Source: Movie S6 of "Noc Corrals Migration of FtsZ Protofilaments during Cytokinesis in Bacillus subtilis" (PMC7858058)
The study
The authors grow B. subtilis at steady state in LB medium at 37°C in microfluidic channels and use time-lapse fluorescence microscopy to ask what Noc, a DNA- and membrane-binding protein thought to act in nucleoid occlusion, does to the cell division machinery.

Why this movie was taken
To follow ZapA, a protein that bundles protofilaments of the division protein FtsZ, in cells lacking Noc (strain DK8172, noc::kan, also ΔepsH to prevent biofilm). Cytoplasmic mCherry, false colored red, shows the cell bodies; a local drop in red along the length marks a division. ZapA-mNeongreen, fused at the native chromosomal site, is false colored cyan; its signal is comparatively weak. FtsZ and the nucleoid are not labeled here. The frames show four horizontal rows of cells lying end to end. 100 frames, one every 2 min, over 200 min. No scale bar or clock is printed. A companion movie shows the wild type.

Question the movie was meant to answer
Where is ZapA in growing and dividing cells without Noc, and how does its position change over time?

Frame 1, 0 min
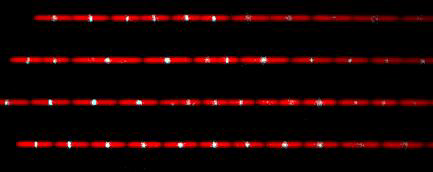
These rod-shaped *Bacillus subtilis* cells grow by elongation along single-file channels and divide where FtsZ, a tubulin-like GTPase, assembles into a ring of treadmilling filaments that directs septal wall synthesis. ZapA bundles those filaments, so its fluorescence is a proxy for the unlabelled Z-ring. Known placement systems are Min, which blocks division near poles and fresh septa, and nucleoid occlusion, in which Noc binds both the chromosome and the membrane and is thought to keep FtsZ from assembling over DNA. These cells lack Noc but retain Min, so the movie asks whether ZapA still gathers at one site or strays, and whether it leaves old sites properly.

At the start, the population is growing and dividing at mixed stages. Most cells hold one dominant ZapA focus or transverse band near midcell, the tight bands probably being mature rings, while a minority carry scattered flecks along the body, perhaps rings still assembling or material not yet condensed. Most completed boundaries, where cytoplasmic mCherry drops, have little ZapA, suggesting that it does not persist long at finished poles. Midcell selection therefore does not strictly require Noc. Both signals fade toward one end of the rows, so faint foci there need not mean less ZapA.

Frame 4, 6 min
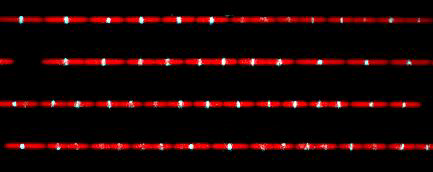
ZapA is being recycled from old division sites to new ones within minutes. As the rows lengthen and slide, some cells can still be followed. In the third row, one long cell with a single bright midcell ZapA focus breaks it into scattered flecks, and by 6 min two shorter cells lie there, each with its own focus near the middle and a faint mCherry dip between them. A long second-row cell likewise gives way to two cells with a focus apiece, and in the bottom row one ring splits into two diffuse patches before a clear mCherry dip appears.

The flecks noted earlier are therefore at least partly ZapA in transit from a finishing ring, not only slow assembly. As constriction ends the old ring comes apart, freeing FtsZ and ZapA. In other B. subtilis work Min drives this step, because FtsZ rings persist at the new poles when MinD is missing (PMC7078482), and these cells still have Min. Without Noc, the transfer still ends mostly near daughter midcells; whether the scattered phase is exaggerated needs the wild-type comparison.

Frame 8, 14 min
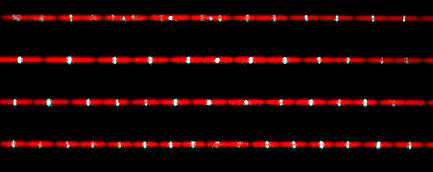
ZapA now runs through a readable sequence that probably mirrors the life of the Z-ring: diffuse patch, tight band across the cell, compact dot, then release. In the third row, faint daughter-cell patches sharpen into bright bands in roughly 4-8 min, as expected if FtsZ filaments are being bundled and more are recruited. In the top row, several neighbouring cells hold dots narrower than the cell, consistent with rings nearly closed. By 14 min some have broken into flecks or paired patches on either side of the old site.

One second-row cell shows the turnover whole: its dot disperses into two faint patches between 6 and 8 min, and both daughters then form bands across a new mCherry dip, one sister ahead of the other. Release is thus faster than rebuilding. Without Noc, ZapA still settles mostly at one central site per daughter; the scattering is brief and tied to division, not persistent misplacement.

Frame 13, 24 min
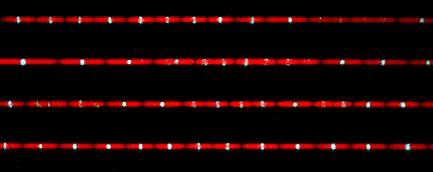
Ring turnover runs through neighbouring cells in clusters, as expected if adjacent cells are close kin with nearly matched cell cycles. In the second row, one midcell ZapA dot breaks into flecks by 18 min, and cells farther along follow over the next 4-6 min. The third row shows how abrupt the end is: a band is still intact at 20 min, a compact dot at 22 min, and only flecks flanking the old site at 24 min. Some flecks appear beside a dot that is still present, so filaments probably begin leaving before the last of the ring is gone.

Rebuilding is slower. Top-row cells that were flecked at 14 min hold midcell bands by about 18 min and mostly keep them at 24 min, while several bottom-row bands are condensing into dots.

The flecks spread into the bodies of the new daughters, where Noc-bound chromosome would normally lie, so Noc might restrict this migration; only the wild type can test that. Final placement remains central.

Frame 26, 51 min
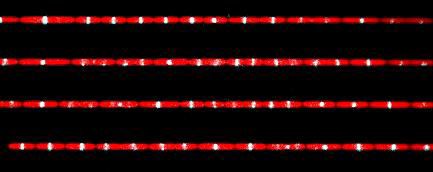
The population has run through roughly one round of ring turnover, and ZapA has repeated its sequence without drifting off-centre. In the bottom row, most of the bands and dots at 24 min give way to flecked daughters by 32-36 min, then to midcell bands by about 42-46 min. Mid-second-row cells rebuild bands by 32 min, hold them about 8-12 min, and release them again between about 40 and 46 min. A cell thus spends more time with a ring than without one, as expected if septum building takes longer than FtsZ assembly.

One top-row cell breaks step. It keeps a strong central ZapA band from about 28 to 51 min and elongates well beyond its neighbours, which meanwhile divide and form new rings. Its ring has assembled but division is delayed, perhaps because septal synthesis is late or slow; one cell cannot tie that to losing Noc. Overall brightness varies between frames, so timing and position are safer than intensity.

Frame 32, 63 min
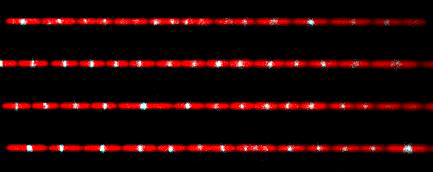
ZapA begins to collect at the next division sites before the old ring has fully gone. In the second row, a long cell has one compact midcell dot at 51 min. By 53 min, flecks flank the dot near the future daughter midcells; by 55 min two patches there have replaced the dot, and the daughter that stays in view holds a band by 57-59 min. The overlap fits freed FtsZ filaments being captured locally as the old ring disassembles, though freshly made protein could also contribute.

In the top row, release starts near the row's middle at about 55 min and reaches cells toward one end of the row by 63 min, matching staggered timing among probable kin. The lagging top-row cell still holds its ring at 57 min, then leaves the row, so its division was never seen. A third-row cell now behaves similarly: it keeps a bright central band from 51 to 63 min while elongating well past its neighbours. Delay thus recurs at correctly placed rings, probably downstream of site selection; a role for Noc remains untested.

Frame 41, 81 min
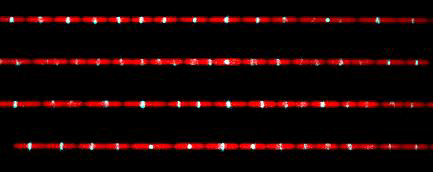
Ring delay in these cells looks reversible. The over-long third-row cell still has its bright central ZapA band at 63 min, sheds flecks to one side at 65 min, and by 69 min appears as two cells, each with a central ring. Its division was therefore late rather than blocked.

One second-row cell near the row's middle does something new: it places ZapA beside a pole. Its central ring comes apart at 65-69 min. One new site is the usual patch within the cell, but from about 71 min the other is a bright band lying against a finished boundary, where Min should disfavour assembly, and it holds that place to 81 min. Filaments released without Noc may have travelled past midcell and been captured near the pole, but one cell cannot show that.

Elsewhere the cycle repeats. A neighbouring third-row cell goes from a dot at 69 min to flecks at 73 min, then paired patches that tighten into bands by 81 min. In the second row, compact dots at 77 min are flecks by 81 min, while one mid-row cell keeps its ring throughout. At 81 min, a top-row cell holds a shrunken dot with flecks on both sides, again suggesting FtsZ filaments leave before septation is complete.

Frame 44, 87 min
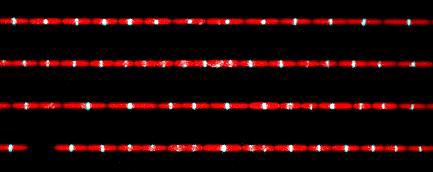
Rings are being handed over again, and sister cells often do not rebuild in step. The top-row dot flanked by flecks at 81 min is gone by 83 min: one daughter already has a midcell ZapA band, while the other stays flecked until 87 min. A third-row pair likewise reaches one band and one diffuse patch, perhaps because the daughters received unequal shares of filaments or differ in chromosome segregation.

In the bottom row, three cells with compact dots become flecked by 83-85 min, and ZapA is regrouping into patches by 87 min. A cell among them keeps its strong central band throughout. The persistent second-row ring also disperses, between 83 and 85 min; at 87 min one part of its ZapA is already a band and the rest a broad smear, with no clear mCherry dip, so settling here is less orderly. Next door, the band against the finished pole stays put. Noc might normally limit such spread, but that needs the wild type.

The bottom-row chain parts at a finished boundary between 85 and 87 min, probably where autolysins split the septal wall.

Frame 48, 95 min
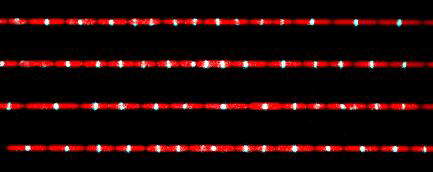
The handover of ZapA resolves within minutes, and most stragglers catch up. In the third row, a long cell holds one dot at 89 min, sheds flecks by 91 min, has a shrinking central dot between two flanking patches at 93 min, and by 95 min only the two patches remain, one in each daughter. ZapA is thus gathering at both new sites while the old ring finishes, probably because treadmilling filaments are captured there. The slow sister in that row tightens from a patch into a band by 95 min, so it was delayed rather than starved of ZapA.

Top-row neighbours release their rings almost together at 89-91 min and are regrouping by 95 min. The persistent bottom-row ring has begun to shed flecks.

The disordered second-row ZapA condenses into two bright bands about half a typical cell length apart, the spacing expected of new sister rings, although no clear mCherry dip separates them yet. The real departure from central placement is next door: the band against the finished pole persists, and an mCherry dip now deepens between it and its sister's central ring. The daughter being cut off there has its one ring roughly a sixth of the way along its length, and none at its middle.

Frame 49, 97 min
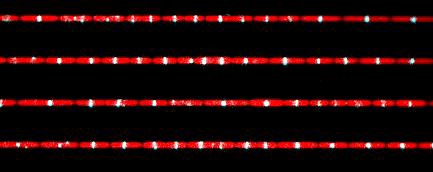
The persistent bottom-row ring finally lets go. Its central ZapA dot, already shedding flecks at 95 min, is replaced by two patches flanking the old site, where only a small remnant is left. One patch is about half again as bright as the other, another unequal split between probable daughters. Third-row cells show the same handover at different stages: one dot has scattered into flecks, another has given way to two separate patches, and a third remains compact while flecks lie on both sides. FtsZ filaments are probably leaving these rings progressively. A top-row dot also disperses, while patches farther along tighten into bands.

The second-row pair keeps both bright bands, still without a clear mCherry dip between them, so these are stable assemblies rather than passing flecks. Newly rebuilt rings in the top row are spaced about as tightly, so the pair are probably sister rings across an unresolved septum. Beside them, the band against the finished pole is still in place but is beginning to shrink.

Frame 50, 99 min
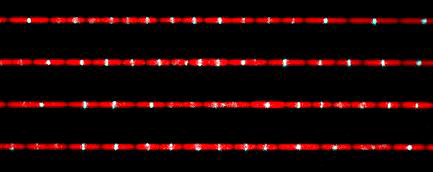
ZapA handover continues, and several rings break up within a single 2 min step. In the third row, the mid-row dot that was already flanked by flecks at 97 min collapses, its ZapA now strewn along the middle of the cell. Toward one end of the bottom row, a compact midcell dot likewise becomes flecks. This speed suits collapse of the last FtsZ filaments as septation ends. Release is not strictly timed, however: the wide third-row cell's bright dot stays intact, and another long third-row cell keeps a smaller dot with flecks on only one side, so its ZapA may be leaving unevenly.

Recovery is also under way. Top-row flecks at 97 min are regrouping into separate patches near the expected daughter midcells, so scattered ZapA again finds central sites.

The ring against the second-row pole now narrows to a dot, and flecks appear toward the middle of that cell, just as at an ordinary closing ring. It is therefore probably constricting off a small polar piece while the freed ZapA moves inward. The neighbouring pair remains as two assemblies at about the same spacing. In the bottom row, the two patches from the persistent ring now look less unequal, though this frame is dimmer, so equalization is uncertain.

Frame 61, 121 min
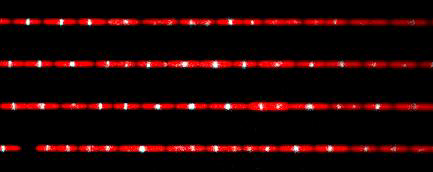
The cells complete most of another ring cycle, and the second-row pair behaves as ordinary sister rings. Its two ZapA assemblies move apart by roughly 70% as the rod elongates, a faint mCherry dip appears between them from about 111 min, and both condense toward dots, one with flecks beside it at 121 min. New wall is evidently being added on either side of a young septum.

Next to them, the ring against the pole seems to finish an off-centre division. Its dot dims, ZapA regroups at the middle of the larger part by about 107-113 min, and a shallow mCherry dip on the dot's inner side leaves it in a very short compartment that keeps a small focus. This is probably a minicell, the clearest consequence here of a misplaced ring.

The wide third-row cell's dot breaks up by 107 min, and by 109 min ZapA sits in two patches that stay apart through 121 min, one often weaker. No mCherry dip forms between them, so septation there probably lags behind ZapA transfer.

Elsewhere, handover is fast: two neighbouring third-row dots at 113 min are dispersed by 117 min, and central bands or patches are back by 121 min. Top-row cells, nearly all ringed at 109 min, begin releasing at 111 min; many are flecked by 121 min.

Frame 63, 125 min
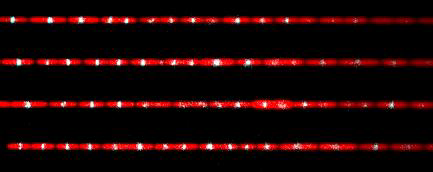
ZapA changes sites quickly in several cells, some going from a dying ring to two new sites in about 4 min. In the second row, a compact midcell dot at 121 min is loose flecks by 123 min and a focus in each daughter half by 125 min, one brighter than the other. A top-row cell already shedding ZapA likewise gains two bands, so some sisters rebuild nearly in step, with assembly sometimes almost as fast as release.

Three neighbouring third-row cells lose their compact dots within the same 4 min: the first retains mainly off-centre flecks, the second has ZapA strewn along its body, and the third already has two patches. Their rings probably matured together through kinship.

The second-row sister rings part ways: one disperses and re-forms as two patches, while the other stays bright. Ring release is therefore decided locally, even between sisters. The wide third-row cell keeps two ZapA sites, one a band and the other loosening into a diffuse patch, still without an mCherry dip between them. It has now swollen to about one and a half times its neighbours' width, which suggests a weakening wall rather than only a late septum.

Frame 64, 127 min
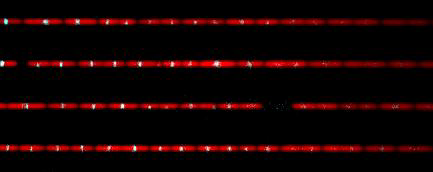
The wide third-row cell probably lyses. Within 2 min it loses essentially all cytoplasmic mCherry, leaving a cell-sized gap with only faint specks, perhaps residual ZapA in an envelope remnant or just noise. Such complete loss fits a burst envelope better than division, which would leave two bright daughters, though displacement out of the channel can't be excluded. Its swelling over the preceding minutes probably marked a weakened wall giving way to turgor. Both of its ZapA sites vanish together, and no mCherry dip ever separated them, which suggests a single cytoplasm whose septum had not closed. One death cannot be blamed on Noc's absence.

The cells on both sides of the gap stay intact and partly close in. Beside it, one neighbour's compact ZapA focus has loosened into a patch, while farther along, ZapA strewn through a cell at 125 min is regrouping. Near one end of the second row, cells part at a finished boundary. Both signals are dimmer across the field, so fading elsewhere need not mean release.

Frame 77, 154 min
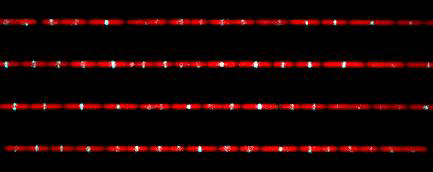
The population completes about one more ring cycle, and ZapA again returns mostly to central sites. At 135 min most cells carry transverse bands. In third-row cells toward one end, bands shrink to dots by 141 min, scatter over 145-149 min, and re-form across the daughters, separated by an mCherry dip, by 154 min. The wide second-row cell recovers too: its ring disperses by 131 min, two broad patches stand there at 135 min, and these are bands by 137-141 min. Broad scattering is therefore not committed misplacement. The probable second-row minicell stays the same short length and keeps its faint focus while its neighbours elongate and divide, as expected of a compartment that no longer grows.

Flanking cells close the third-row gap by 135 min, but faint specks remain between them, favouring lysis with a squeezed envelope remnant over displacement. One neighbour divides its ZapA between two new sites by 149 min, whereas the other keeps one bright central focus from 135 to 154 min. Its septation is probably slow, although contact with the remnant or Noc loss cannot be assigned as the cause.

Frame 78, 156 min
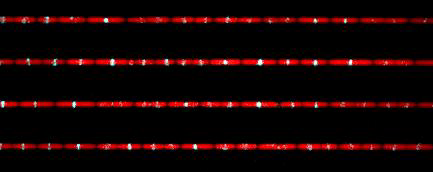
Three rings collapse within a single 2 min step, while neighbouring rings persist, so local release continues without a population-wide trigger. In the third row, one cell's compact midcell ZapA dot becomes flecks strewn along its body; a bottom-row dot does the same. A top-row dot toward one end of the row has already given way to two weak patches, one on each side of the old site. FtsZ filaments probably scatter as these rings finish closing, and the top-row ZapA is already near likely daughter sites.

Another third-row ring is caught earlier: its bright dot remains, but flecks now lie in the cell body on both sides of it, the denser ones on one side. Its filaments are probably leaving before the septum is finished, and unequally. The bright focus beside the probable lysis remnant stays put, extending that cell's delay without showing whether contact with the remnant or Noc loss contributes. Most second-row rings are unchanged, so their assemblies outlast this rapid release phase.

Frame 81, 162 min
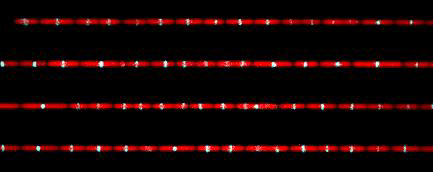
The cell beside the lysis remnant finally begins to release its ring. Its central ZapA dot stays put through 160 min, then shrinks among flecks on both sides at 162 min, so its long delay was reversible and contact with the remnant did not block turnover.

Recovery is rapid elsewhere. The third-row cell strewn with flecks at 156 min has a separate ZapA focus in each half by 158-160 min. A bright top-row dot still present at 158 min scatters by 160 min, and two foci stand there at 162 min. Sisters do not always match: a second-row dot dispersed by 158 min leaves one band and one diffuse patch, suggesting uneven FtsZ recapture.

Meanwhile, a third-row band near the row's end closes into a round dot over the 6 min, probably as its septum constricts. Terminal top-row cells are lost between 156 and 158 min, likely after separating at a finished boundary. Without Noc, scattered ZapA still regains central sites.

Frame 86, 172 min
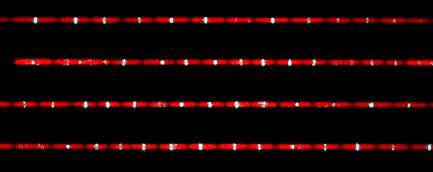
The cell beside the lysis remnant completes its handover. By 164 min its central ZapA dot is gone and the protein sits at two sites. One becomes a strong band, while the other is still a broad patch at 172 min, another unequal recapture of FtsZ filaments. Uptake in that half is probably slow, though still centred near an expected division site.

In the second row, two neighbouring bands close into round dots by about 168-170 min, then shrink amid flecks by 172 min. Two dots nearer the opposite end also break up in this last step, while rings between them persist. This fits septa of similar age finishing together, not a row-wide signal.

Reassembly can be quick: a third-row dot with flanking flecks at 164 min gives way to two foci by 166 min. Nearby diffuse patches tighten into bands over the next 4-6 min. Chains also part at finished boundaries in the third and second rows. Without Noc, ZapA again scatters mainly at ring release and regroups centrally.

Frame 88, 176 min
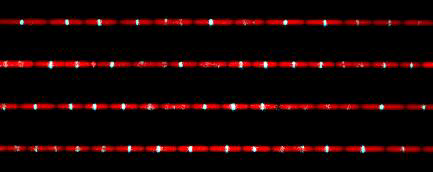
Ring collapse moves through several second-row cells in turn. Of the two neighbours near the row's end that held shrinking ZapA dots, one has its ZapA strewn along the cell by 174 min and in two patches by 176 min; the other, which held a patch, small dot and flecks, already has two bands by 174 min. Farther along, one compact dot scatters by 174 min and another by 176 min, although the cell between them keeps its ring. A third-row dot also scatters at 176 min, while a top-row dot goes to two patches in a single 2 min step. Loose and regrouped ZapA are therefore only minutes apart, as expected if FtsZ filaments leaving a closing ring are quickly captured at new sites.

The broad third-row patch near the lysis remnant tightens into a strong band by 174 min, so that probable daughter was delayed, not unable to assemble a ring. Between the two new second-row bands a faint mCherry dip appears only at 176 min. The cytoplasm probably becomes visibly separated after ZapA has already moved, so the absence of a dip soon after release does not imply misplaced rings.

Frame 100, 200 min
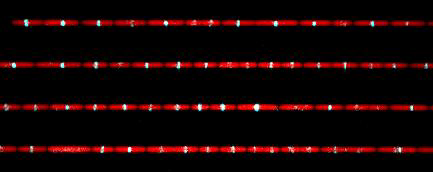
ZapA keeps cycling through central rings, but one bottom-row cell fails to rebuild its ring. It holds a strong band at 180 min, which is strewn along the body by 184 min and stays so through 200 min, with no clear mCherry dip and little elongation after 188 min. Its neighbours finish handovers meanwhile, so the ring may have collapsed before septation finished, or growth may be failing. Noc loss cannot be assigned from one cell.

Elsewhere recapture works: a top-row dot still bright at 184 min is dispersed by 186 min, and both daughters hold bands by 190 min; a bright third-row dot at 188 min gives way to two sites by 192 min, which brighten by 200 min. The ring rebuilt beside the lysis remnant persists throughout, so slow turnover recurs in that lineage.

In the second row, the probable minicell keeps its small ZapA focus until it nears the end of the row at 192 min. Its length has not changed measurably since about 133 min, close to an hour in which the row could double roughly twice. Its retained mCherry argues against debris, and its constant length fits minicells in other B. subtilis work, which do not elongate once formed (PMC7078482). It is the lasting product of the one clearly off-centre ring.

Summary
*B. subtilis* cells lacking Noc elongate, divide and hand ZapA from each finishing ring to new sites. ZapA, which bundles FtsZ protofilaments, serves here as a proxy for the unlabelled Z-ring. Rows expand fast enough to double in about 29-33 min. Most cells hold one ZapA band or dot near midcell. Bands shrink to dots, probably as septa constrict, then break into flecks, often within 2 min (22-24, 97-99, 154-156 min). ZapA gathers into patches near daughter midcells and tightens into bands, usually within about 4-10 min. Sometimes flanking patches appear while the old dot remains (93 min), so filaments probably leave before closure is complete. An mCherry dip can lag behind this transfer.

Neighbours often cycle together, but release is local and sisters can differ. Some rings are delayed: one over-long cell keeps its ring until about 63 min before dividing. One second-row cell builds a ring beside a pole (71-97 min) and probably buds off a minicell. A swollen cell with two ZapA sites probably lyses at 125-127 min, and a bottom-row cell keeps ZapA strewn from 184 to 200 min.

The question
Without Noc, ZapA sits mainly as one central band or dot per cell (0, 63, 99, 154 and 200 min), leaves as division finishes, and regroups near the middle of each daughter (51-63, 89-95, 162-166 min). Between rings it spreads as flecks through the daughter bodies, usually for minutes. Central placement therefore does not strictly require Noc, with one clear exception: the subpolar ring.

The movie shows where ZapA goes, but Noc's role only partly. In the wild-type companion, finishing rings also break into flecks, so scattering is not unique to the mutant. Widely spread ZapA is somewhat commoner here (about 7% of cell observations against 4%), in line with Noc limiting migration, but the ranges of individual rows overlap and this is one movie of each. Showing that ZapA crosses the chromosome needs a nucleoid label.

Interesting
1. One ring assembles against a finished pole by 71-73 min, stays about 25 min, then shrinks, leaving a very short compartment that keeps a small focus and does not lengthen (followed to 192 min). Filaments that stray past midcell without Noc might be trapped there, or Min may have failed locally. I am confident of the position, fairly confident of a minicell, and not of the cause; no equally lasting subpolar ring was found in the wild-type companion. Counting such rings in many cells with DNA, membrane and MinD labels would test this.

2. Sister cells sometimes rebuild unequally, one with a band and the other with a diffuse patch (83-87, 158-172 min). They may inherit unequal shares of FtsZ filaments or differ in chromosome segregation. I am fairly confident of the asymmetry, not its cause. Photoconverting ZapA in the old ring and imaging nucleoids would separate these.

3. One bottom-row cell loses its ring, then neither rebuilds it nor elongates much after 188 min. Its ring may have collapsed before septation, or growth may be failing. The persistence is clear, the cause is not. Membrane and DNA stains with viability or membrane-potential dyes, in many mutant and wild-type cells, would help.

